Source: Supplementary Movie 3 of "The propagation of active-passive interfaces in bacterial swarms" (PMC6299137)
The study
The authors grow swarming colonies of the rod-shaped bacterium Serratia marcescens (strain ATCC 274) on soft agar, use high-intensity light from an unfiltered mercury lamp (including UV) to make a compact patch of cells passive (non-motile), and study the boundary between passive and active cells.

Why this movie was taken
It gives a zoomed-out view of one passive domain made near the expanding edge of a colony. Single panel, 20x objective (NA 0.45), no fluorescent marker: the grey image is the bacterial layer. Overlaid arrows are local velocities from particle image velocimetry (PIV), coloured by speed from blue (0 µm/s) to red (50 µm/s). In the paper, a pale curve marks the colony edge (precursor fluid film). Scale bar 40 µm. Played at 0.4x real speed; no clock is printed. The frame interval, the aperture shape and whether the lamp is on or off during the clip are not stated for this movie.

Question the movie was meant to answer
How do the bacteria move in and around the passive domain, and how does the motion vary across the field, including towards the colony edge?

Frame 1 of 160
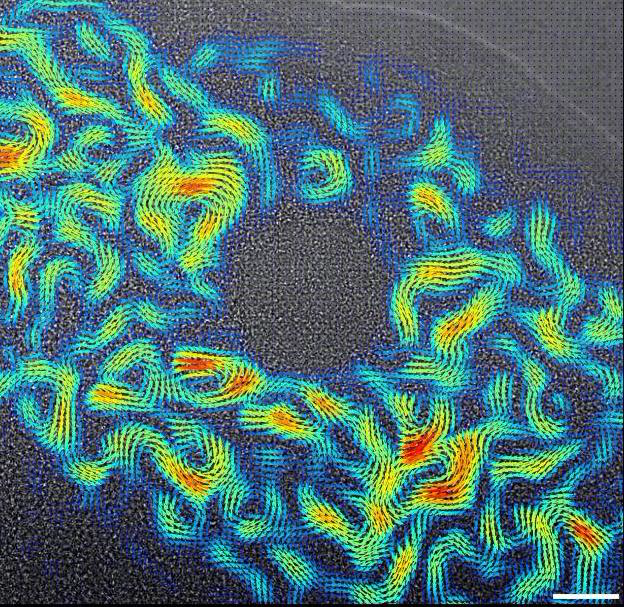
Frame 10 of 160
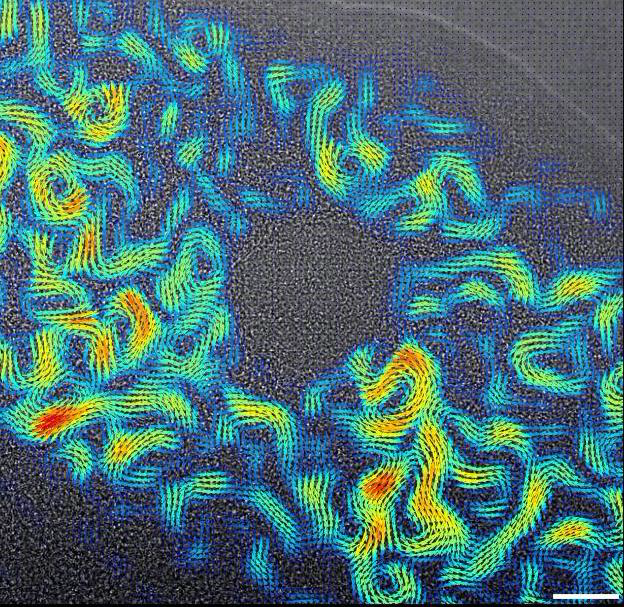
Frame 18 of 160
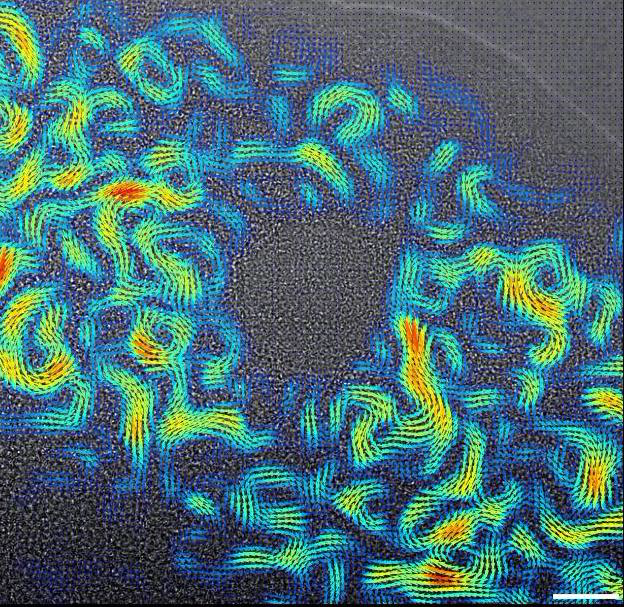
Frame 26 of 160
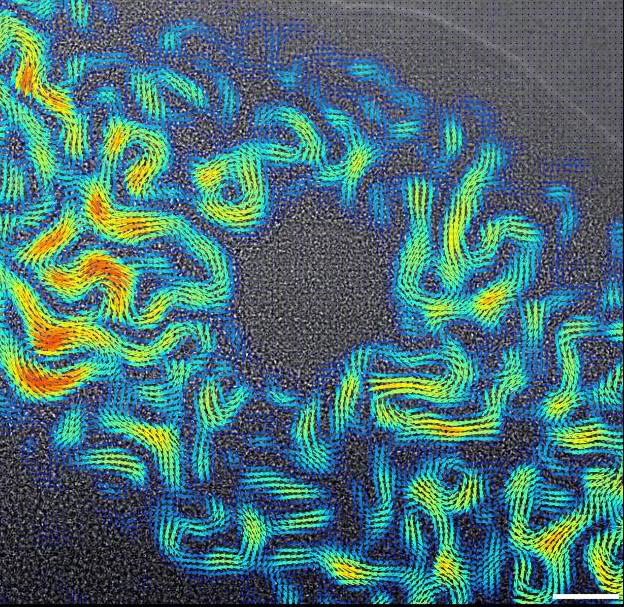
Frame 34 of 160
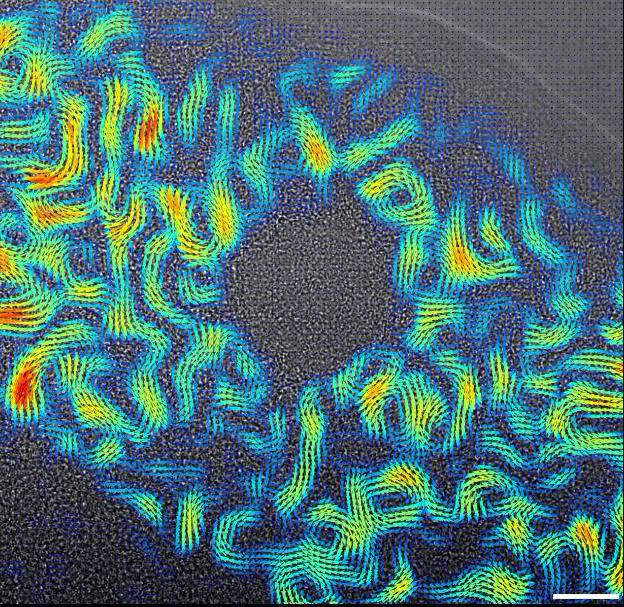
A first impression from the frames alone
The passive domain's rim is reworked without the domain clearly shrinking. Seen: the core texture stays fixed throughout. By the end the outermost 2–4 µm has changed (note 19), yet there is no clear net shrinkage. Known: active flow can shear cells from a jammed boundary, and the study's dissolution movie shows a similar domain shrinking. Inference: the rim may exchange cells, with rods pulled loose and others lodged or jammed in their place. It could also be a thin layer of partly impaired, still mobile rods. Either would make the interface a dynamic layer about one to two cell lengths thick before visible erosion starts. A lamp still switched on could also balance erosion. This could be the first step of dissolution.

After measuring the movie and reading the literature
Passive patch rim loosens; patch erodes slightly
In this one clip the outer few micrometres of the light-stopped bacterial patch slowly rearrange while its core stays frozen, and the patch loses about 4% of its area, mostly at one stretch of edge, in line with the diffuse, eroding boundary that the source paper describes.

When part of a Serratia swarm is stopped by light, the stopped rods are held by their neighbours while the living swarm churns around them. The reader proposed that the patch's outer 2-4 µm is reworked although the patch does not shrink. What could not be tested comes first: single cells are not resolved, lamp timing is unknown, the frame interval could not be recovered, and rim change showed no significant link to nearby flow, though that speed readout was poor.

The rim change is real. In 36 of 36 sectors of this one domain the outer 3 µm loses more texture over 128 frames than the ground further in, and by a clear margin in 30. It occurs in 14 of 16 sectors whose edge did not move, fades over about 3-5 µm, and leaves the core frozen (0.947 between first and last frame). Drift is negligible, and arrows are not the cause: the same layer appears in movie 4, which has none, and in movie 5.

The claim of no shrinkage is not confirmed. Measured by texture, static area falls about 4% (289 µm² lost, 48 gained). But the loss is uneven: only 5 of 36 sectors retreat more than 2 µm, all neighbours on the lower edge, and 16 barely move. It happens in the first half; afterwards the radius is flat or slightly rising, so the reader's impression was fair for part of the clip. The permutation p of 0.009 rests on eight windows.

The simplest account, about 80% likely, is early erosion: rim rods are nudged in place and some are carried off. That the swarm's flow does this is taken from the paper; it is not shown here. Balanced exchange is unlikely as the main process, since at most 10 µm² of newly frozen ground was found, but losses and gains nearly balance in the second half, so some exchange remains possible. A half-impaired rim cannot be excluded.

The source paper already covers this. It describes a passive region continuously eroded and remodelled, a boundary 4-10 µm thick (4.0 µm in my fit), and a length over which passive bacteria are pushed without being dislodged. Its tracer fluctuates before escaping, and its erosion is uneven and faster away from the colony edge; this clip leans the same way but not significantly (p = 0.17). What remains is a different measure and the numbers for one clip, so the finding scores low.

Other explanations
1. Overlay, compression, drift or focus (under 5%). Against: drift 0.2 px or less and a stable core; the layer is present in overlay-free movie 4. For: overlay compression may add some noise at the very edge.
2. Balanced exchange, with rods lodging where others left (about 7% as the main process). Against: 289 lost against 48 gained; newly frozen ground 0 µm² (strict) or 10 µm² (lenient), against 8.8 or 66 µm² eroded. For: in the second half losses and gains nearly balance (185 against 153); 56 µm² static in both end windows carries different texture; some sectors bulge outward for a time. The strict search is insensitive, so minor exchange is not excluded.
3. A rim of partly impaired, still mobile rods (about 10%, may coexist). Not separable here; it needs labelled cells. The paper reports temporarily passive cells after weaker or shorter exposure.
4. Lamp on and balancing erosion (about 5%). Against: no bright patch and net loss. For: flat second half.

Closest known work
PMC6299137 (source paper, opened): nearest. Same system, same few-micrometre diffuse rim, passive cells pushed without being dislodged, uneven erosion. Left over here: only a different measure (long-lag texture against depth) and the numbers for this clip.
PMC13490374 (opened, passages): bacterial turbulence makes a liquid droplet interface fluctuate; differs in being a fluid interface, not a jammed cell layer.
PMC12084156 and PMC9200279 (not opened, abstracts only): yielding of dense active particles; swarm-to-biofilm transition. General leads, not tests.

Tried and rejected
Arrow-free outline as domain size: too noisy (about 6000-8450 µm²). Rim change against local arrow speed at lags -20 to +20 frames: not distinguishable from shifted-sector nulls. Frame rate from texture displacement against arrow colour: failed, 48 patches and an implausible value. Newly frozen ground: 0 strict, 10 µm² lenient. Erosion facing away from the colony edge: mean -1.33 µm (12 sectors) against -0.38 µm (12 sectors facing the edge), the direction Supp. Fig. 5 would predict, but rotation null p = 0.17, so not claimed. Net radial or tangential drift of the outer 8 µm: about 0.01 µm, nil. A placeholder line in a check (static-mobile-static) is not a measurement and is not used.

